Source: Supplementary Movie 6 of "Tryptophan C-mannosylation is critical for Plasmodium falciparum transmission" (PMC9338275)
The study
The authors delete DPY19, an enzyme that adds mannose to tryptophan in certain parasite proteins, and test what it does in the malaria parasite, including when gametocytes inside human red blood cells are activated to become gametes.

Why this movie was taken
It is a control recording of a female gametocyte (macrogametocyte) of the unmodified parental line, NF54. Purified stage V gametocytes were activated in ookinete medium and imaged live by lattice light-sheet microscopy at 23 °C, about one volume per second. Cyan is Di-4-ANEPPDHQ (cell membranes); orange is SPY650-tubulin (microtubules). The frames are 3D renderings in a gridded box; at the end, membranes are at left and tubulin at right. Other cells share the field. A clock is printed below; its last reading is about 24 min 41 s. Scale not stated for the movie.

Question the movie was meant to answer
How do the female gametocyte and the red blood cell around it change after activation, and when?

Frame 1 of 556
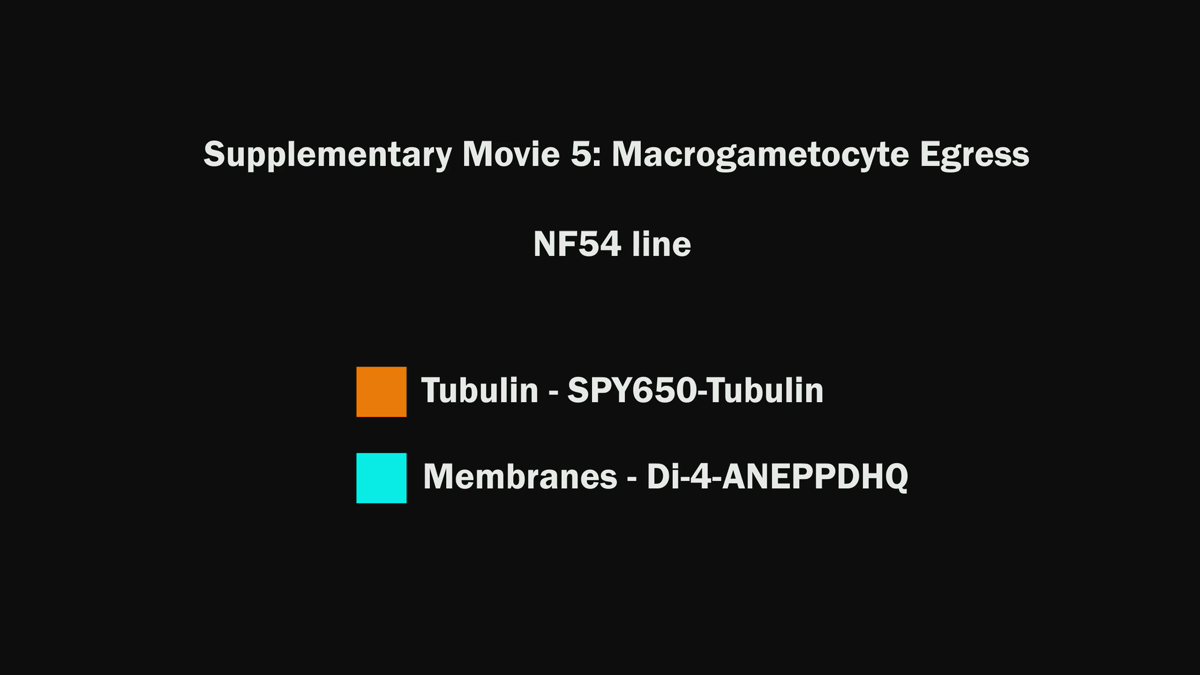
The system is a mature female *Plasmodium falciparum* gametocyte living inside a human red blood cell, enclosed by its own plasma membrane, a parasitophorous vacuole membrane and the host cell membrane. Under its surface, an inner membrane complex backed by microtubules builds the crescent shape of earlier stages, and by stage V much of that microtubule array has usually been taken apart.

In the mosquito gut, cooling and xanthurenic acid switch the cell on. Work elsewhere shows that cGMP signalling through protein kinase G, with calcium release, makes the gametocyte round up and secrete egress vesicles. The vacuole membrane then breaks first and the red cell membrane after it, freeing a gamete that can be fertilised. Males also replicate DNA and assemble flagella, whereas females do not, so a female should show no axonemes.

Here ookinete medium and 23 °C supply the trigger. Di-4-ANEPPDHQ will report the membranes and SPY650-tubulin the microtubules, giving the normal NF54 timing against which loss of DPY19 can be judged.

This frame is only the title card, naming macrogametocyte egress in NF54. No cell is visible yet, so whether the parasite is still elongated, already rounding or still enclosed must wait for the first rendering.

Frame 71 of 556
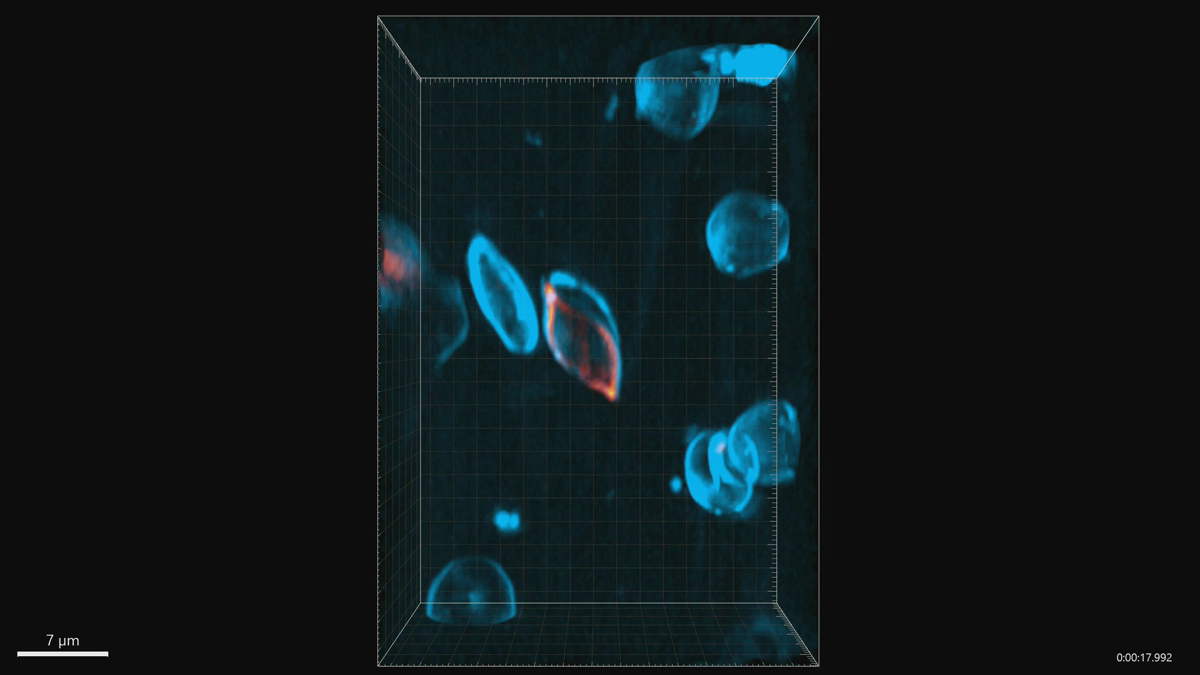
The female gametocyte is still elongated and enclosed at the start of the recording, about 10 µm long and tapering to two points, so rounding up has barely begun, if at all. SPY650-tubulin outlines its edge and is strongest at both tips, which suggests that microtubules still brace the cortex. My earlier remark that this array is mostly gone by stage V does not fit this cell well, although the dye probably binds polymer through a taxane-type ligand and might help preserve it. No coiled axoneme-like bundle is seen, as expected for a female.

The red cell membrane hugs one flank and bows away from the other, a continuous arc probably enclosing leftover host cytoplasm. That arc looks wider after 18 seconds, but neighbouring cells also shift and turn, so rotation explains it better than swelling. The adjacent cells without tubulin signal are probably uninfected erythrocytes, which lack microtubules. The clock starts with recording, not necessarily activation.

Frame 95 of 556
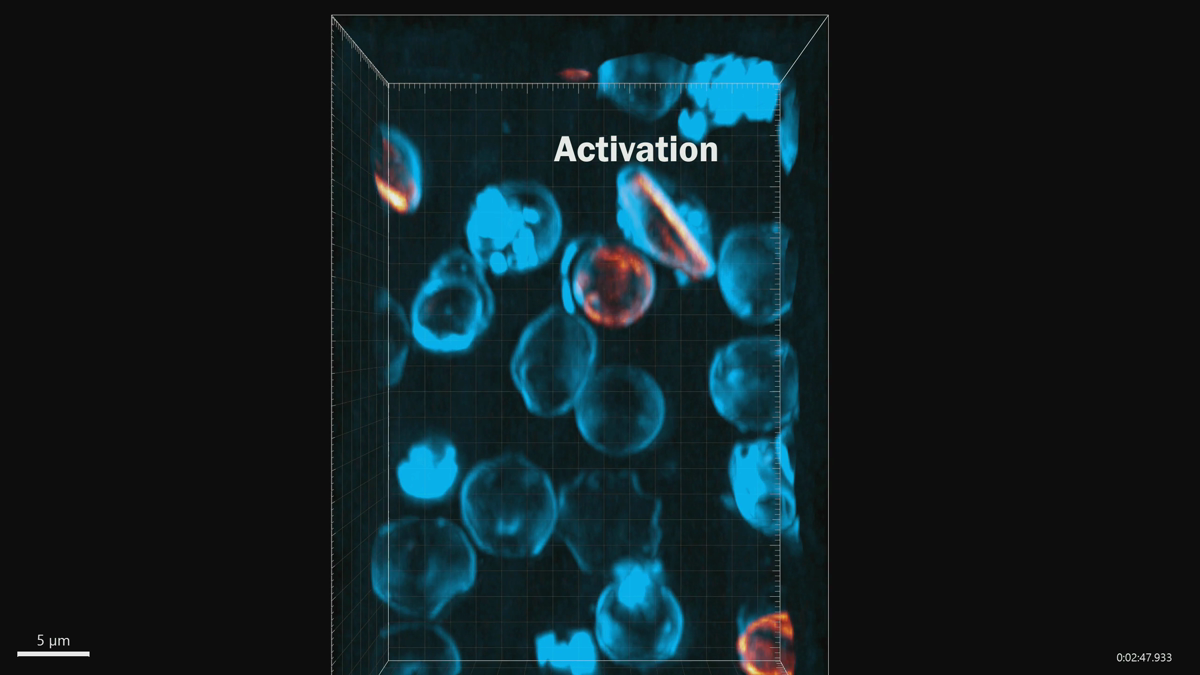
The female gametocyte has answered the activation signal by rounding up, going from a two-pointed spindle to a sphere about 5–6 µm across by 1 min 48 s on the clock. The ends give way unequally: near 1 min 06 s one is already blunt while the other keeps its tubulin-rich point, and at about 1 min 36 s that point is only a bright cortical patch. This intermediate, and the sphere's persistence to 2 min 48 s, argue against a mere end-on view.

SPY650-tubulin is now patchy around and across the cell, so the cortical bracing has probably been dismantled or rearranged with the inner membrane complex, although the label has not vanished. A neighbouring gametocyte of unknown sex that settles nearby stays elongated around a straight tubulin bundle, so the shared medium alone does not explain the timing.

A membrane crescent now flanks the sphere and runs on as a thin arc over its top. It can be followed from the loose arc beside the spindle, so it is probably slack red cell membrane displaced as the parasite shortened. Rupture of the host membrane is not evident, so rounding appears to precede egress.

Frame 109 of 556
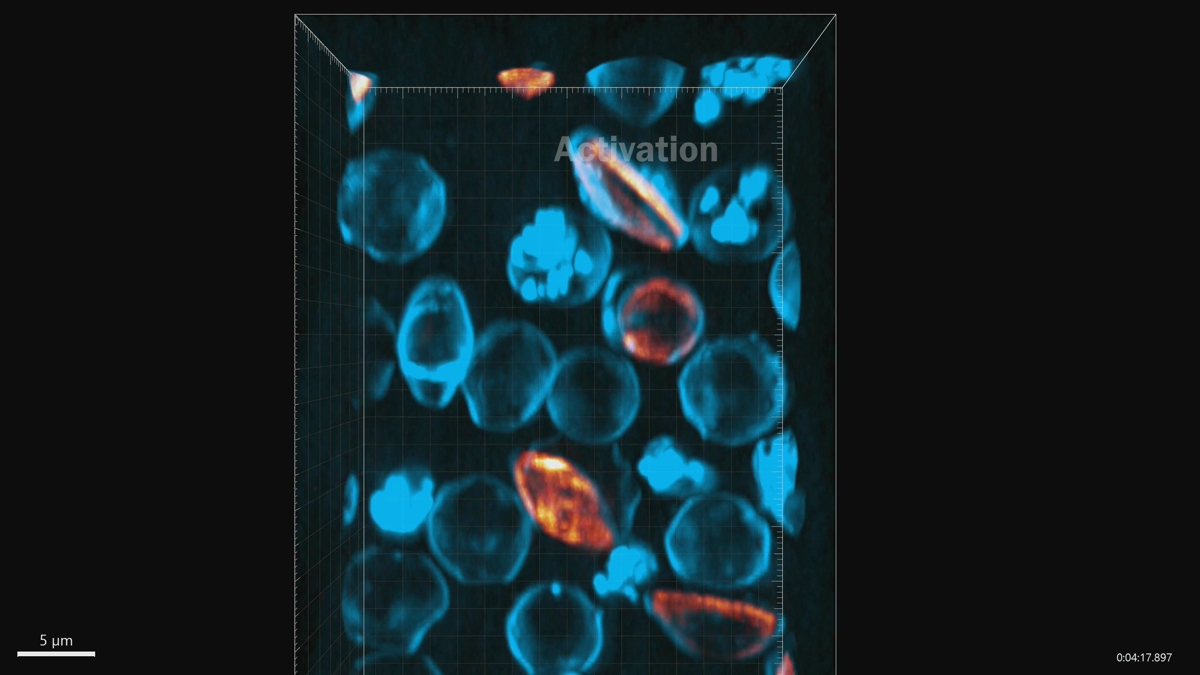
The female gametocyte has finished rounding up and now holds its shape: it stays a sphere about 5.5 µm across from 2 min 48 s to 4 min 18 s, still apparently waiting to egress. SPY650-tubulin, which crossed the cell's face earlier, lies mainly in an uneven rim around a dimmer interior from about 3 min onward. Remaining microtubules or tubulin are therefore probably held near the cortex, although rotation could contribute. No axoneme-like coil appears.

The membrane crescent travels with the sphere as the cells drift, which favours displaced host red cell membrane over an unrelated remnant. Its varying width shows no clear opening, so I see no rupture, and this view cannot reveal whether the vacuole membrane has already broken.

The neighbouring gametocyte keeps its straight tubulin bundle, and others of unknown sex settle into view still elongated. A ragged, empty membrane beside one newcomer predates its arrival, so it is not evidence of that cell's egress.

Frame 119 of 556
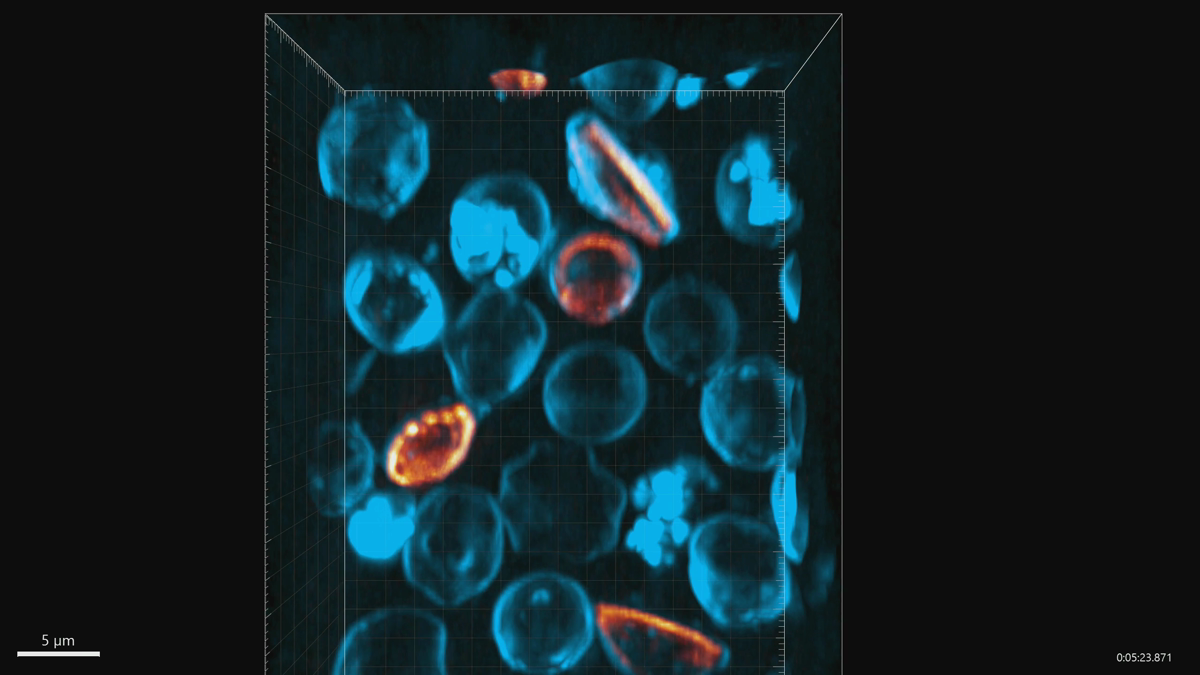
The rounded female stays in the post-rounding, pre-egress state: it holds its spherical form from 4 min 18 s to 5 min 24 s and shows no discharge or abrupt gap in its surroundings. SPY650-tubulin remains a cortical cap and patches around a dimmer interior, with no axoneme-like coil. The membrane crescent beside it shrinks, widens and is last a thin outline close against the sphere. That fluctuation fits folded host membrane turning with the cell better than progressive rupture.

The brighter newcomer, of unknown sex, may be starting its own rounding. Its tapered body becomes a shorter, lemon-shaped cell by about 4 min 54 s, roughly 8–9 µm falling to 7 µm, and tubulin gathers into a beaded rim. Partial loss of cortical bracing could explain this, but the cell also tumbles, so foreshortening could contribute. The gametocyte with the straight bundle is unchanged.

The ragged membrane stays behind as the newcomer drifts away, supporting a separate, probably damaged or deformed erythrocyte.

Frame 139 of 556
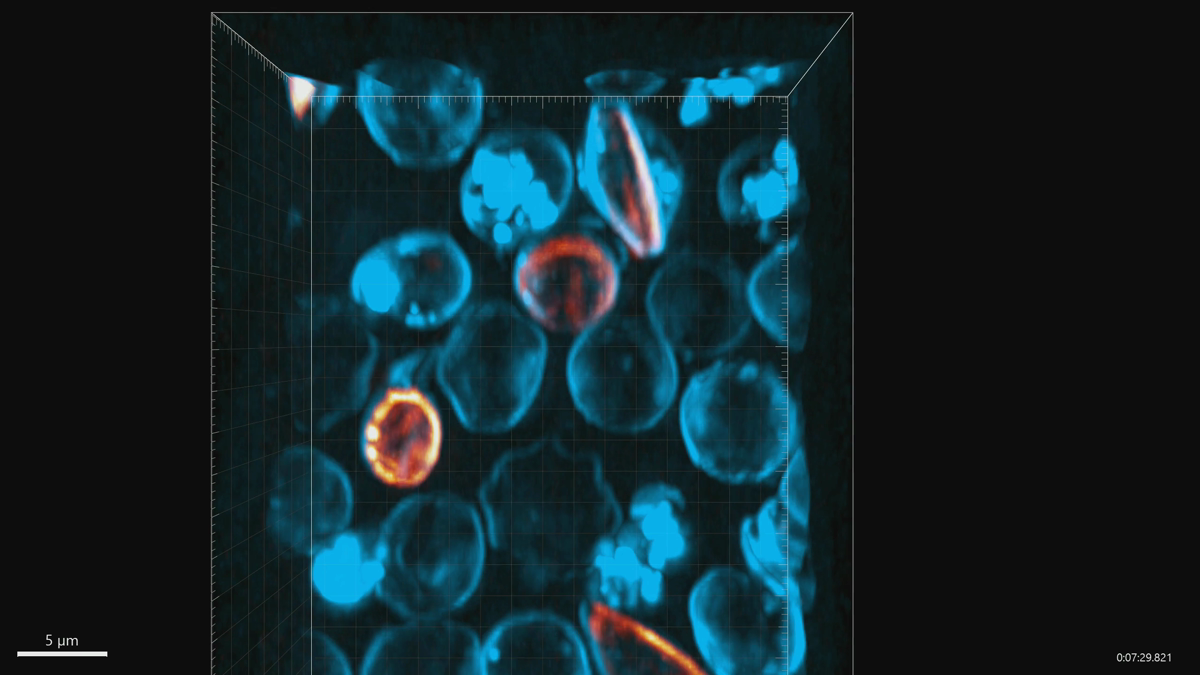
The rounded female is still waiting to egress. From 5 min 24 s to 7 min 30 s it stays a sphere about 5.5 µm across, and its slight apparent growth matches the changing magnification. SPY650-tubulin shifts between the rim, a basal patch and a faint central streak without forming a coil, so this is probably rotation or disordered residual polymer, not axoneme assembly. Membrane label stays close to its surface, with no clear rupture.

The brighter newcomer gives stronger evidence of rounding. It keeps two tapered ends to about 6 min 06 s, blunts by 6 min 48 s, and is oval by 7 min 12 s, about 5.5 by 4 µm. Tubulin remains in a beaded rim, suggesting that cortical microtubules bunch or fragment before they disappear, although tumbling still contributes. A wispy membrane at one end could be host membrane or an adhering remnant, so egress cannot be inferred.

The gametocyte with the straight bundle merely turns, underlining how unevenly these cells respond in the same medium.

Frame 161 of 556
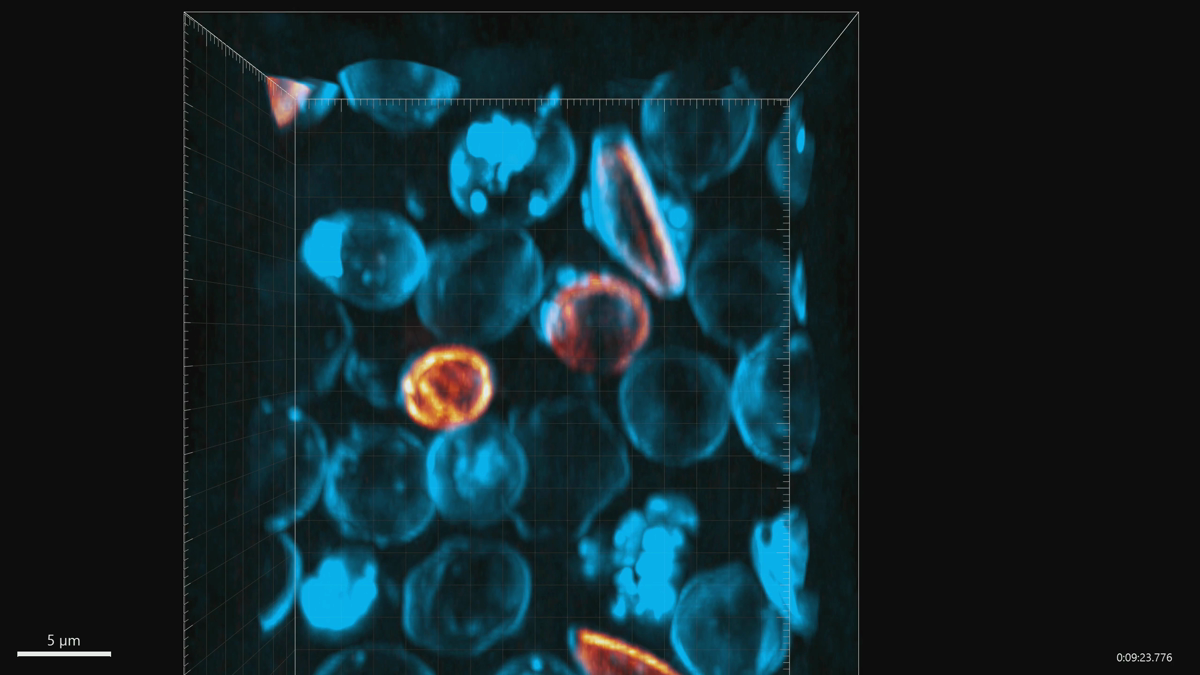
The female has probably begun to break down one of the membranes around it. Until about 8 min 48 s a smooth membrane outline, about 5.7–5.9 µm across, fits closely around the 5.2 µm tubulin rim. From about 9 min a bright membrane patch marks one flank, and by 9 min 24 s it is a row of small rounded blebs. In the related *P. berghei*, the vacuole membrane ruptures and vesiculates inside the red cell before the red cell membrane opens (PMC5824807), so these blebs may be vacuole membrane. Curling red cell membrane could look similar, because Di-4-ANEPPDHQ does not tell the two apart. A smooth outline still follows the rest of the parasite, and no opening or sudden release is seen. The parasite keeps its size, and its central SPY650-tubulin streak fades without forming a coil.

The brighter newcomer has almost completed rounding, going from an oval to roughly 4.8 by 4.2 µm. Its beaded tubulin rim becomes more continuous, with curved strands inside. These could be early axonemes in a male or cortical microtubules seen in projection, so its sex stays open. The straight-bundle gametocyte remains elongated.

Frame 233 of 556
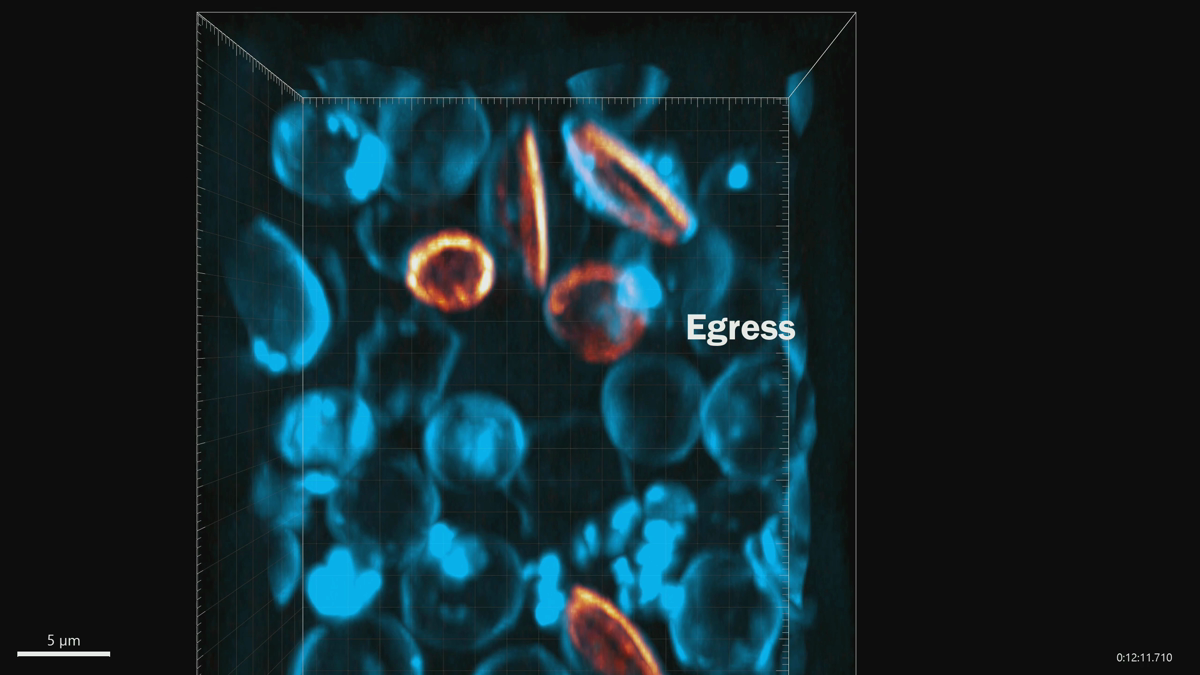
The female now leaves its red cell, and the exit itself can be placed between about 10 min 54 s and 11 min 06 s, roughly nine minutes after it became spherical. The host membrane first swells away from it. By about 10 min a smooth outline some 6.4–6.6 µm across surrounds a parasite still about 5.2 µm wide, and the bright blebs lie within that outline, gathering from a row into a clump. *P. berghei* shows the same order, with host-cell swelling and vacuole vesicles before the red cell membrane opens (PMC5824807), so the blebs are probably vacuole membrane. At 11 min 06 s the parasite no longer sits inside the outline. It lies beside a thin, round, empty membrane of similar size, with the clump at the junction. This is probably the host ghost, because it replaces the envelope at nearly the same place while the adjacent erythrocyte stays separate. The pore is not resolved, but the clump probably marks it. Over the next half minute a curved fold and a few small vesicles appear at the ghost's mouth, as a curling rim would look.

The parasite keeps its size and patchy cortical SPY650-tubulin, so it slips out without an obvious shape change. The authors' egress label spans about 9 min 36 s to 12 min 36 s. Blebs beside the unrounded straight-bundle gametocyte show that blebbing alone does not prove egress.

The brighter newcomer loses its internal strands, which weakens my early-axoneme suggestion. A second elongated gametocyte drifts in nearly edge-on, with faint host membrane bowed from its flank.

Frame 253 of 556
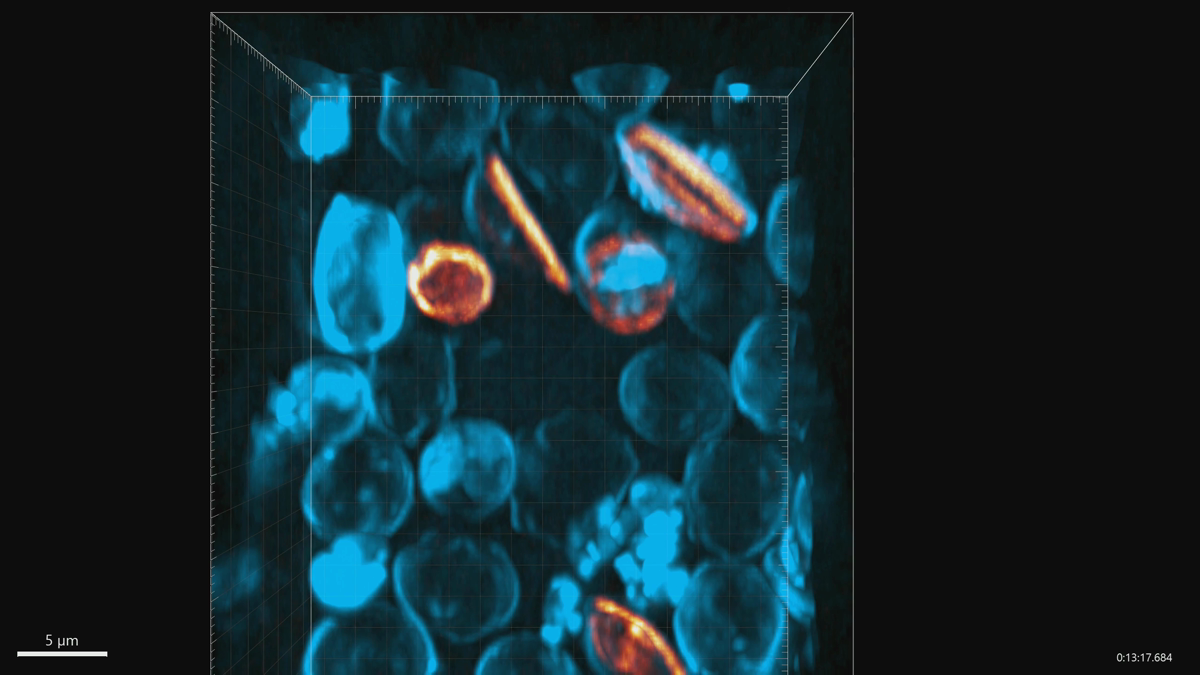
The female is outside its red cell but has not shed the empty ghost. From 12 min 12 s to 12 min 42 s the compact membrane clump sits on one shoulder of the parasite, with pale thin membrane beyond it, and by 13 min 18 s the clump lies across the parasite's face. The parasite's tubulin patches change arrangement too, so the cell has probably rolled with the clump attached. A thin membrane arc now cups the opposite side, slightly off the surface. The ghost, joined at the clump, has probably swung almost into line with the parasite, so that its outline is seen around it; a neighbouring erythrocyte in projection is the less likely alternative.

The parasite stays spherical, a little over 5 µm across, with patchy SPY650-tubulin and no axoneme-like coil, consistent with a female.

The brighter rounded cell keeps its tubulin rim, but signal spreads across part of its interior from about 13 min, probably through turning. The elongated gametocytes only tilt or drift, including the one flanked by blebs, so exposure to the same medium still has not rounded them.

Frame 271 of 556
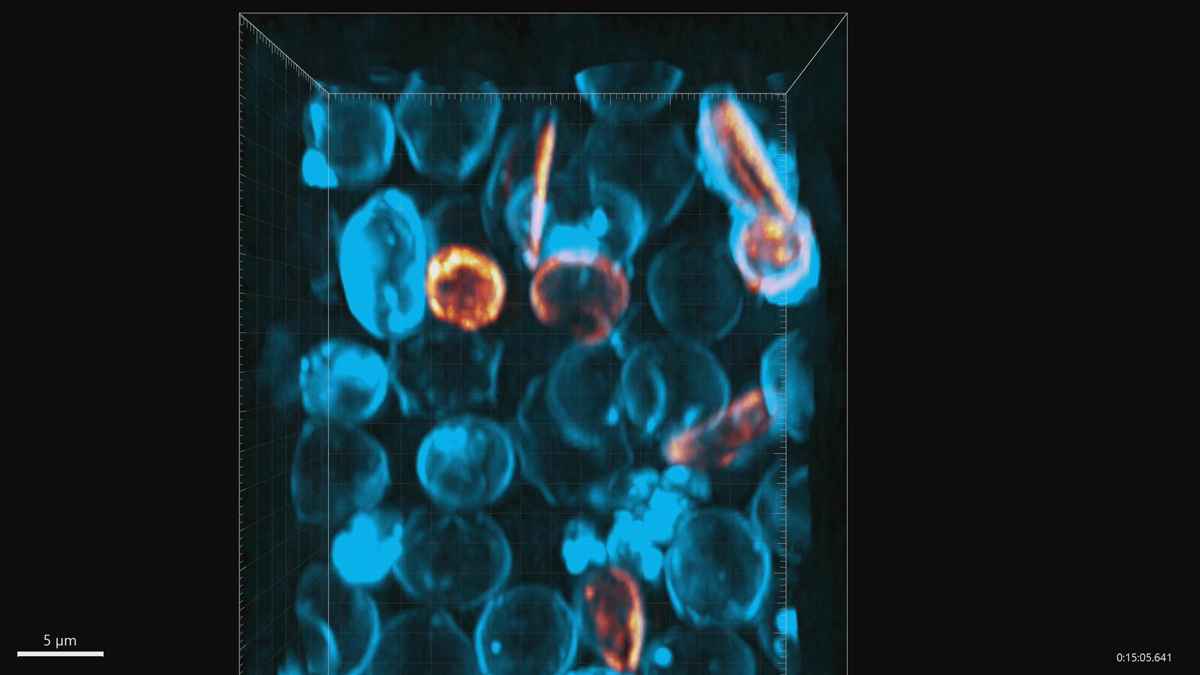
The egressed female stays joined to its empty host membrane by the clump. Until about 13 min 54 s the clump lies across its face. The cell then rolls, and from 14 min 30 s the clump caps one pole, with small projections from it and a thin, rounded dome of membrane beyond. The dome changes sides together with the clump, and by about 15 min its edges turn outward on both sides of the parasite's pole. This side view therefore probably shows the opened ghost as a cup, with the parasite sitting at its mouth and vesiculated membrane filling the gap. Outward curling of the red cell membrane has been described for egressing *P. falciparum* gametocytes, as cited in PMC5824807.

The parasite stays about 5–6 µm across, with tubulin in a patchy rim. A small tubulin-labelled bulge opposite the clump at 15 min 06 s is too brief to interpret, and nothing resembles a beating axoneme.

The brighter rounded cell and the elongated gametocytes keep their forms. A rounded, tubulin-positive newcomer in a thick membrane coat drifts in beside the blebbed one; its sex and egress state are unknown.

